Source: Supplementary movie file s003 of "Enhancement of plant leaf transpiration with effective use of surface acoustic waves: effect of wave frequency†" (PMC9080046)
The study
The authors apply surface acoustic waves (SAW) at 10, 15 or 20 MHz to living leaves of Epipremnum aureum (sold as Scindapsus) and test how wave frequency affects water transport and transpiration.

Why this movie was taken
It is one of the dye-transport recordings. The leafstalk was cut to about 7 cm and placed in blue food dye diluted 1:5 in water, so blue colour reports where the solution has travelled. The leaf margin, far from the midrib, lies on a 0.5 mm PDMS sheet bonded to the lithium niobate SAW substrate. The striped comb at the bottom edge appears to be the electrode pair that generates the waves (designed aperture 6 mm). The frequency is not printed; from file order this is probably the 15 MHz case, but that is unsure. Single colour view from a CCD camera; 13 frames, matching the stated 10 min intervals over 2 h. Room held at 25 °C and 40% humidity. No clock or scale bar.

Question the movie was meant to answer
Does the distribution of dye in the leaf change during SAW exposure, and if so, when and where?

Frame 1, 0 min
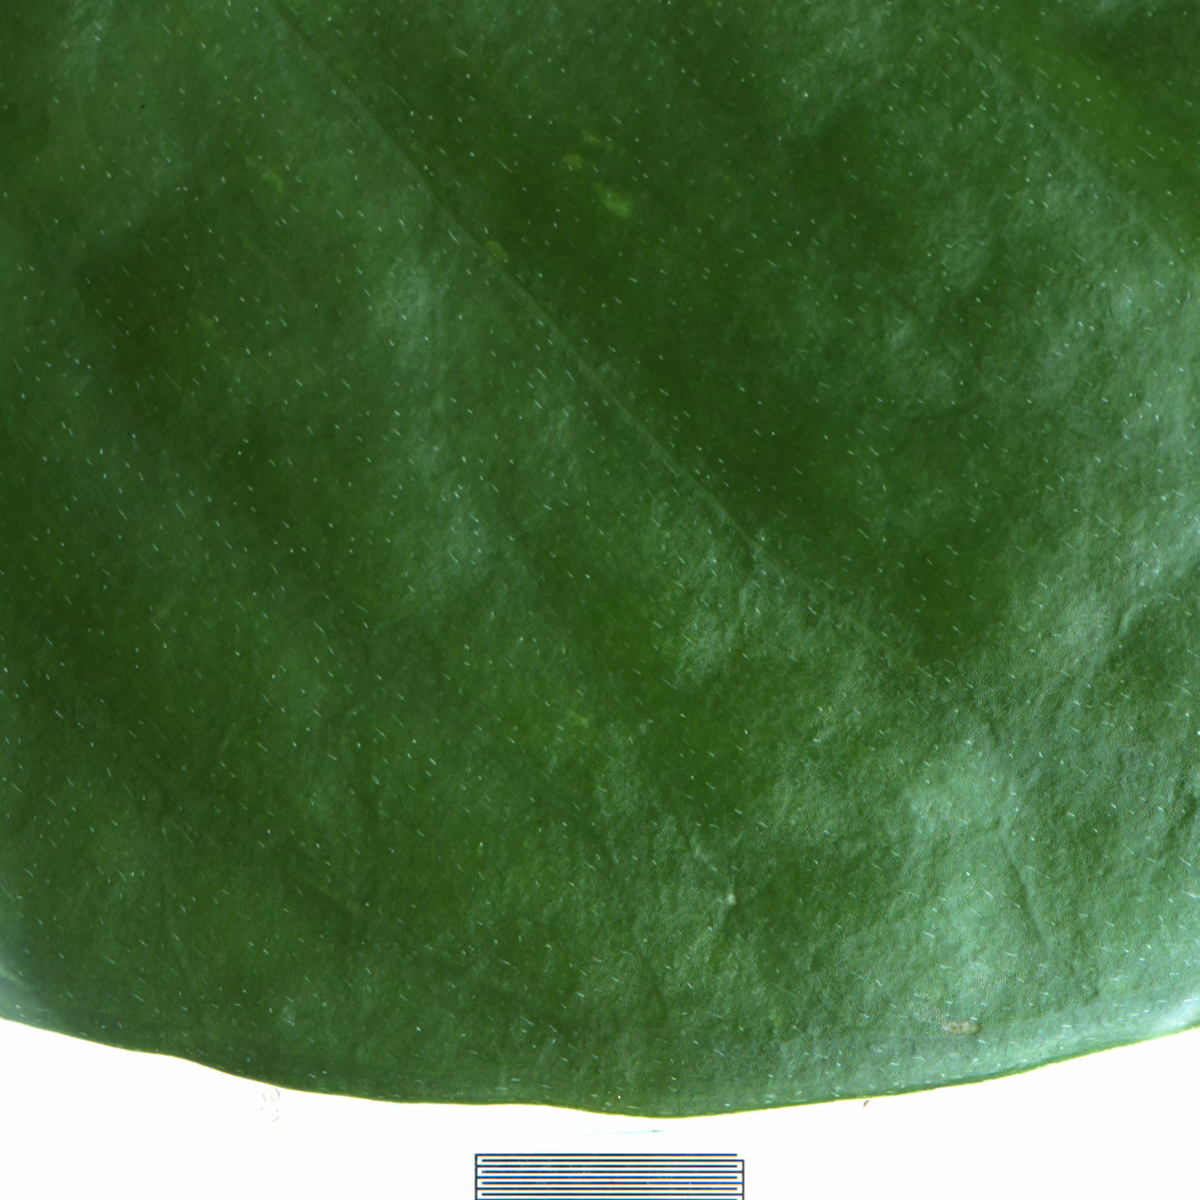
The blade of this Epipremnum leaf is the far end of a water pathway. Water is normally drawn up the leafstalk in dead, hollow xylem conduits, spreads through lateral and then finer veins, passes into the mesophyll, and evaporates into air spaces that open through stomata. That evaporation supplies the pull. Cutting the stalk removes the roots, so uptake from the dye solution should depend mainly on transpiration. Dye is an imperfect tracer of water, because cell membranes and walls can hold it back while water moves on.

The experiment asks whether acoustic energy entering the margin beside the electrodes changes this flow. It could do so by vibrating or warming the tissue, altering stomatal opening, or damaging cells so that they leak.

At the start, the blade looks intact and well hydrated: it is evenly green with chlorophyll, a lateral vein runs obliquely toward the margin, and the edge shows no wilting or browning beyond one small tan blemish. The short pale streaks scattered through the blade are probably crystal-containing or fibre-like cells, common in this plant family. No vein or patch of mesophyll is distinctly blue, so dye has not visibly arrived; the bluish sheen on raised areas is cuticle glare and should not be read as dye.

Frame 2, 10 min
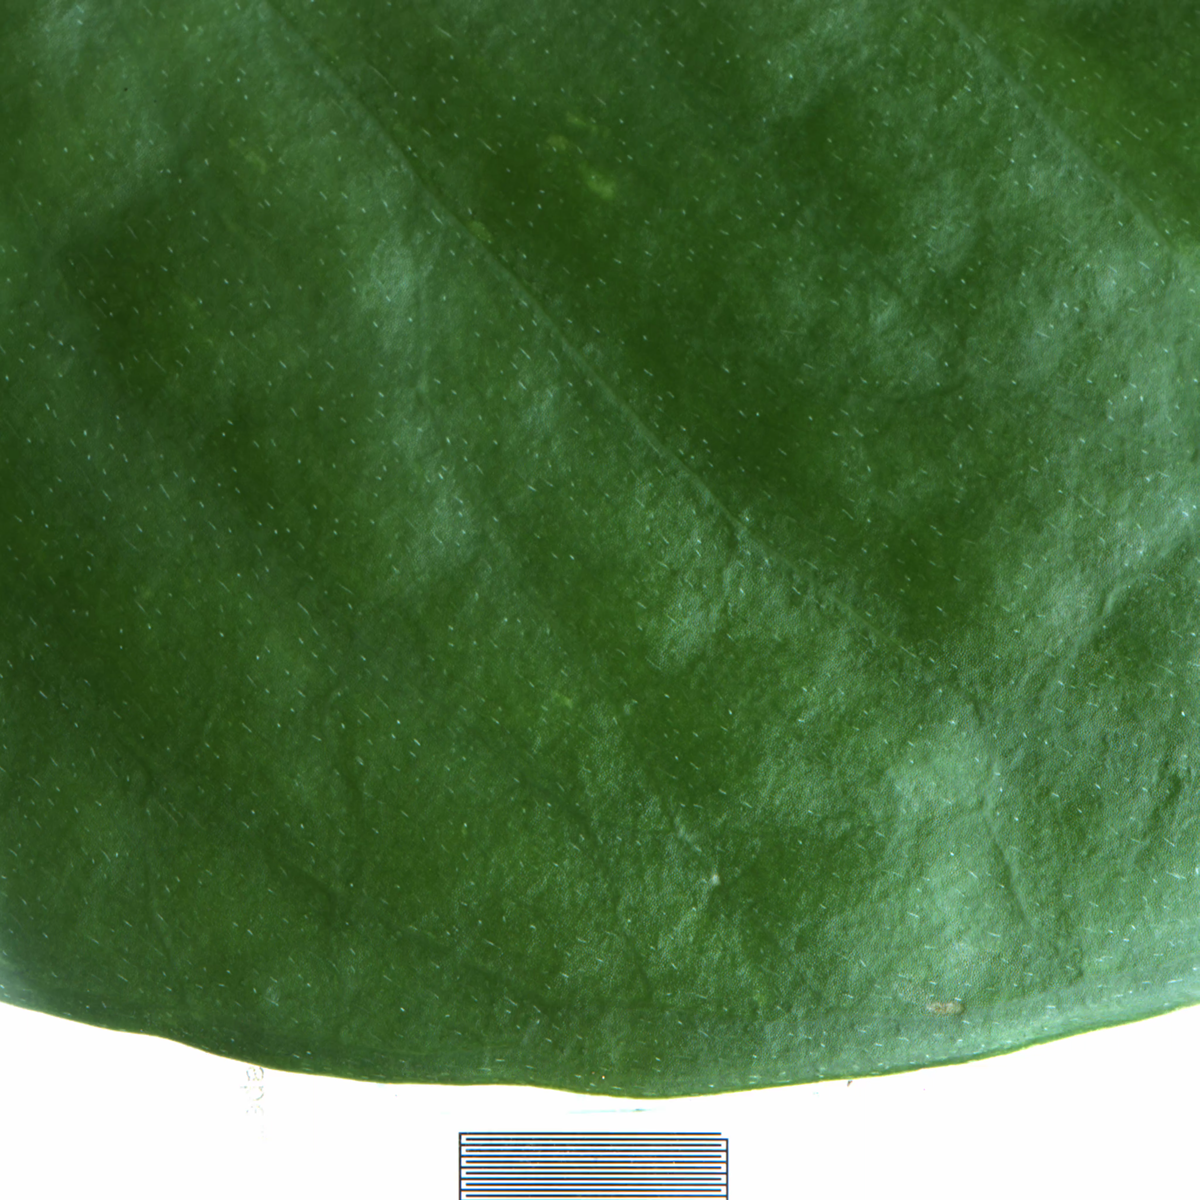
The blade is still supplying its margin without visible dye arrival. The lateral vein and the finer veins toward the edge remain green or slightly darker than the mesophyll, with no distinct blue line or halo. The finer veins near the margin, to one side of the electrodes, stand out a little more as dark branching lines. That could be the first trace of dye in the xylem, but slight changes in vein relief or in focus would look the same, so it needs to strengthen along the same branches before it counts as arrival.

Leaf and electrodes shifted together, so this is no sign of wilting or leaf movement. The margin keeps its outline and colour, and no water-soaked or browned patch has appeared beside the electrodes, so ten minutes have caused no obvious cell damage there. Water may already be flowing: dye must first travel the cut stalk and the major veins, and a little of it would be hard to see through chlorophyll-rich tissue.

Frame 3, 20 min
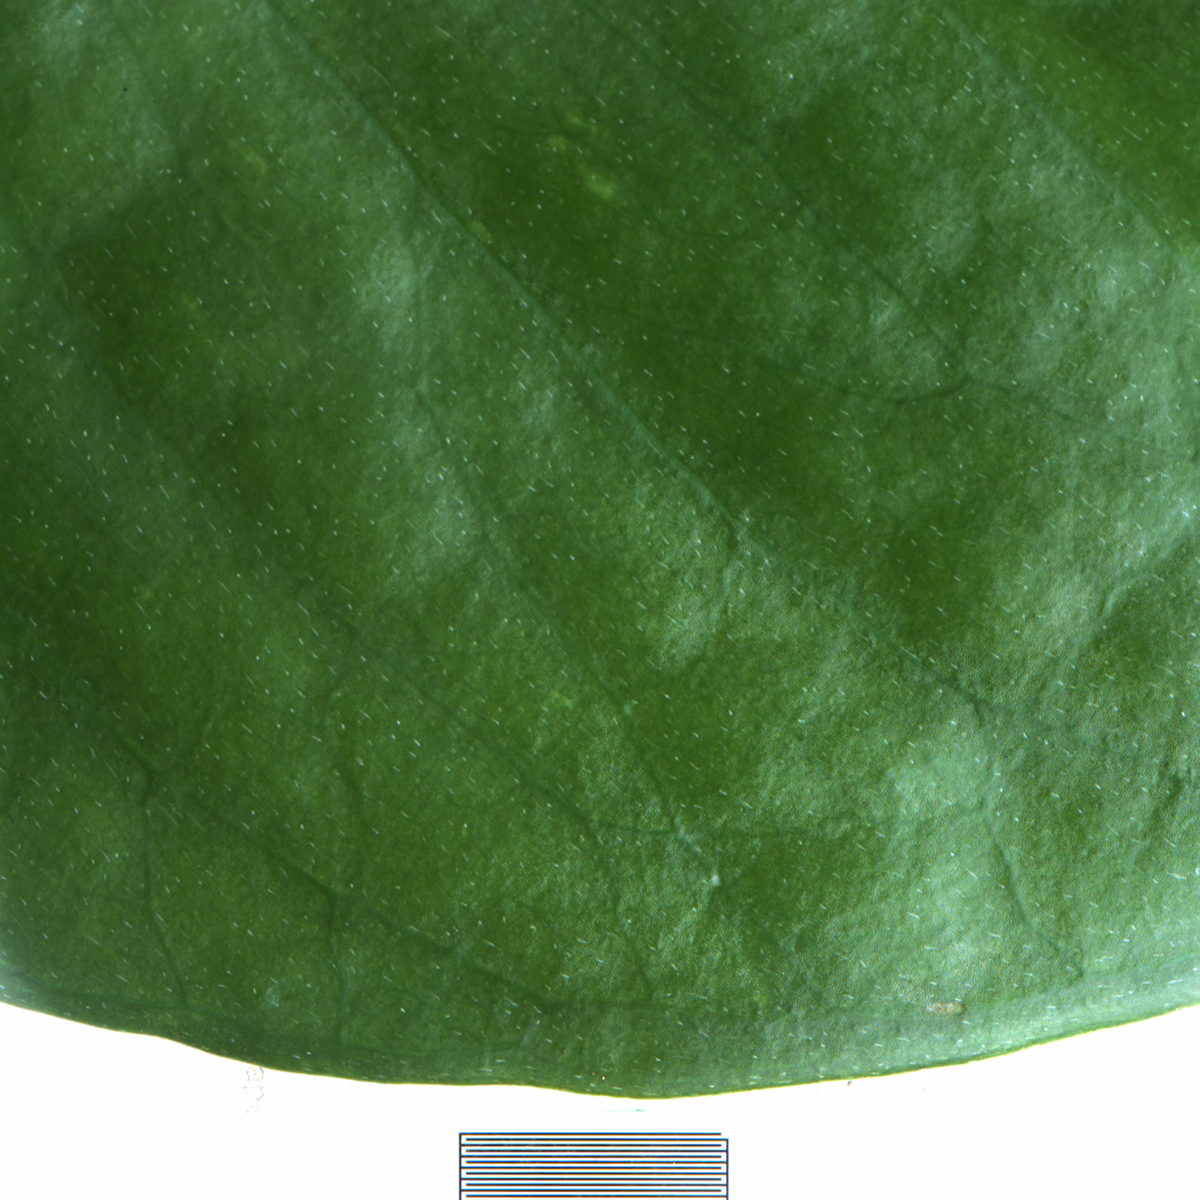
The leaf's xylem is now very probably delivering dye solution to the whole visible blade. Within ten minutes the vein network emerges almost at once: lateral veins, the oblique minor veins between them, their cross-links, and branches ending just inside the edge. The view has brightened slightly and softened in focus, but that would not darken narrow veins against the tissue on either side of them, so dye arrival is the better reading. The lines look dark green rather than clearly blue, as expected for dye seen through chlorophyll-rich mesophyll.

The dye remains confined to veins, with no halo in the mesophyll. Xylem conduits offer little resistance, whereas beyond them water must cross bundle-sheath cells and walls that can hold dye back. If the stalk entered the dye at time zero, covering at least its 7 cm within 20 min means over 3 mm per minute, plausible for transpiration alone. Veins darken by similar amounts near the electrodes, far from them and high in the blade, so this first delivery looks like ordinary leaf-wide supply and nothing yet points to a local SAW effect.

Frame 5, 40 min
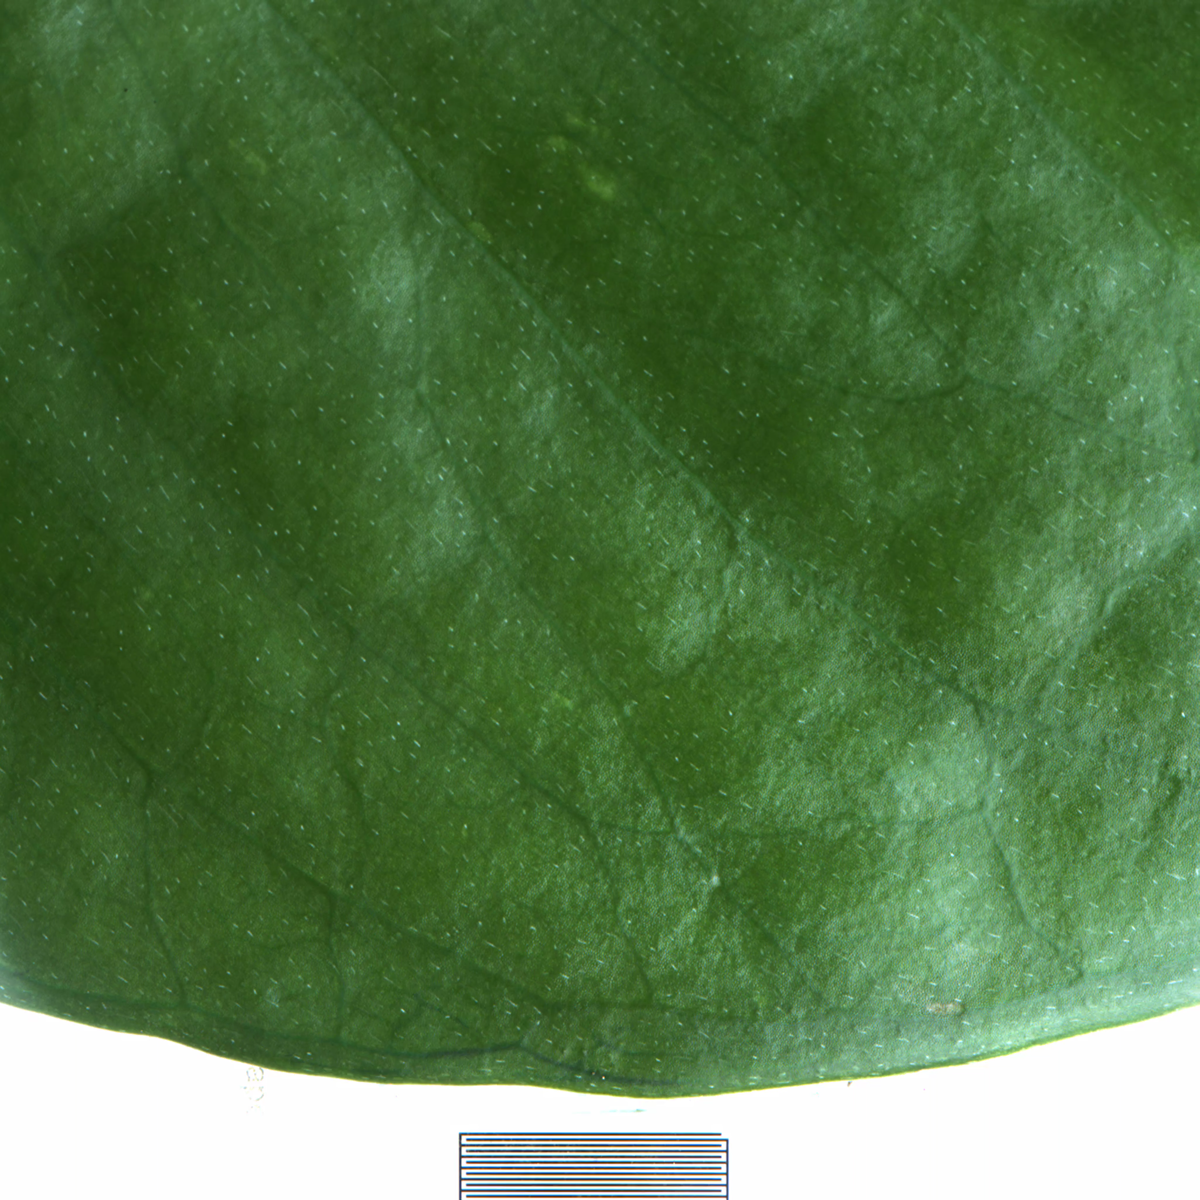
The leaf's marginal vein, which runs just inside the edge, is now concentrating dye, and it does so first in front of the electrodes. By 30 min the clearest new staining is a short segment opposite the middle of the electrode pair. By 40 min a distinctly blue-black line runs along most of the edge facing the electrodes and, more weakly, about 1.5 mm onto one flank, taking the electrode aperture as 6 mm. It fades before the electrodes' far end, and fine cross-branches have appeared just inward of it. The oblique veins feeding the margin have hardly deepened since 20 min, so dye is probably building up where conduits end: water leaves by evaporation while most of the dye stays behind.

The margin beyond the electrodes' far end shows only a very faint line. A start opposite the electrodes fits local SAW warming or stirring that raises water loss there. Several branches also join the marginal vein at this place, so unequal supply from the lateral veins could explain it as well. The mesophyll has no clear blue halo and the edge is not browned, which argues against gross cell leakage.

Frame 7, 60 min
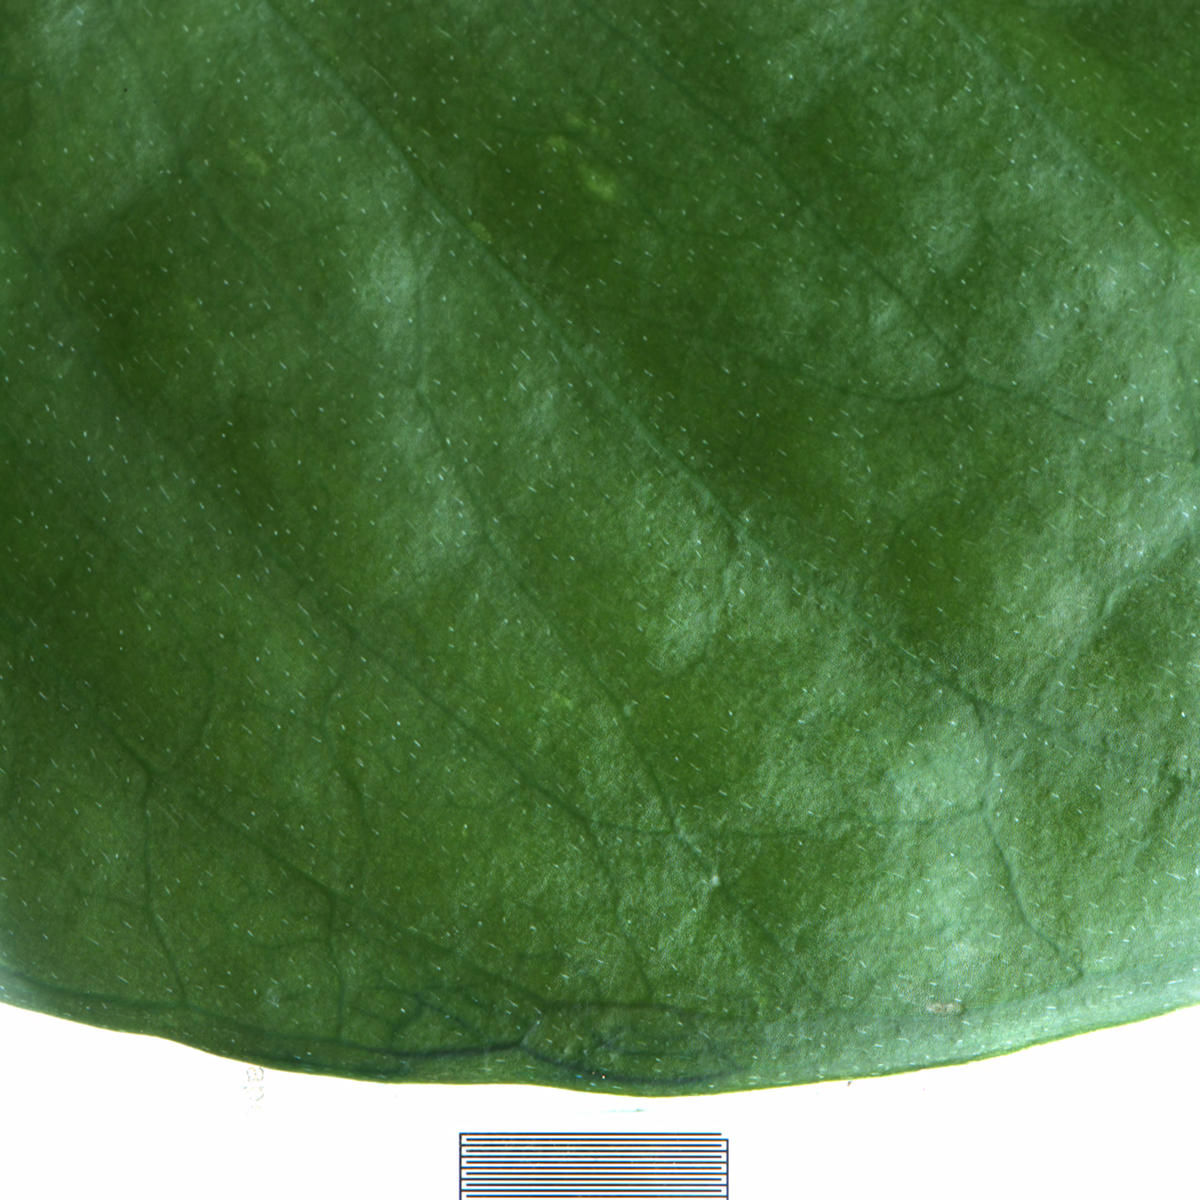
The leaf's finest veins beside the electrodes are now loading with dye, so this part of the margin is probably a strong local sink for xylem water. At 50 min a few cross-branches inward of the marginal vein have sharpened. By 60 min they form a closed blue-black mesh, and the marginal vein has filled further along the edge in front of the electrodes, with fine, nearly parallel branches beside it. The larger veins upstream have barely deepened, which fits dye concentrating where water leaves the xylem.

The new staining lies mostly opposite the electrodes, spilling to one flank, while the margin on the other side stays green. This strengthens the case for a local SAW effect, perhaps faster evaporation from warming or wider stomata, or easier flow out of the veins. Uneven vein supply remains possible without an unexposed leaf. Dye still follows vein lines almost everywhere, and the edge keeps its shape, so widespread cell rupture is unlikely.

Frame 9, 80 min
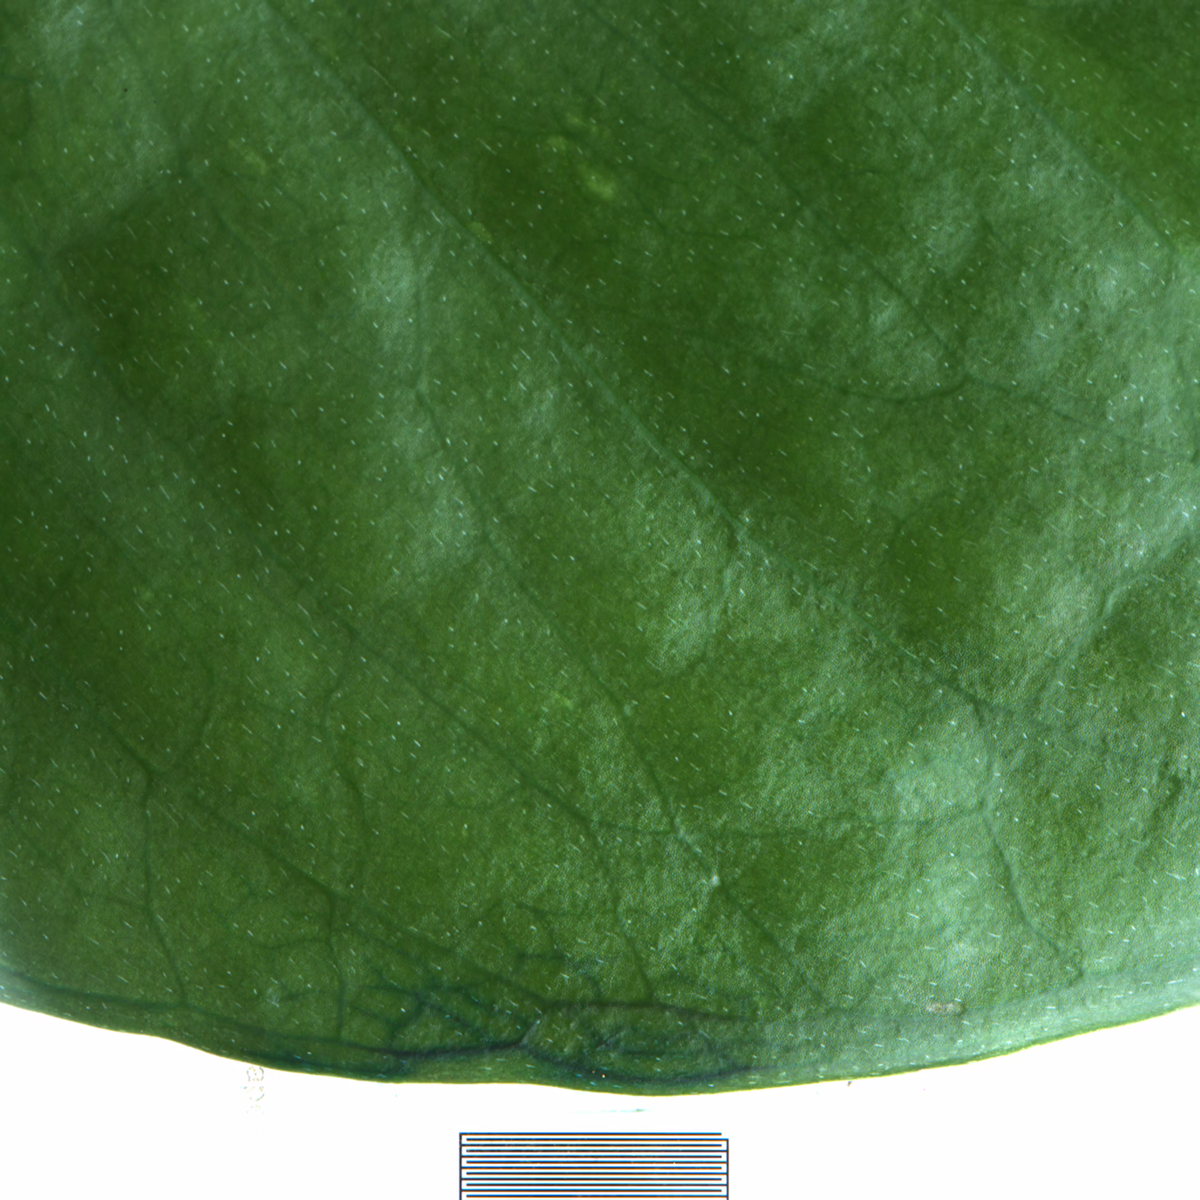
The leaf's margin in front of the electrodes keeps drawing in and retaining dye, so it remains the strongest sink in view. The vein mesh there darkens through 70 and 80 min, roughly doubling the clearly stained area since 60 min, and more fine branches fill on its inland side, about 3 mm from the edge. The marginal vein stains along the whole edge facing the electrodes, fading just past their far end. The feeding veins upstream change little, so dye is still accumulating at the delivery end.

The mesh veins now look broader, with soft bluish edges. Dye may be starting to seep from xylem into the walls of surrounding cells, although light scattering around a darker vein could look similar. Most mesophyll between the veins stays green and the edge holds its shape, so gross cell rupture still seems unlikely.

The stained zone is centred off the electrodes: about two thirds of it faces them and nearly a third lies on one flank, reaching some 4 mm past that end, while the opposite flank remains almost unstained. A local SAW effect is favoured, but this lopsided shape suggests that the vein layout also steers where dye collects. Warming, wider stomata and easier outflow from veins cannot be separated here.

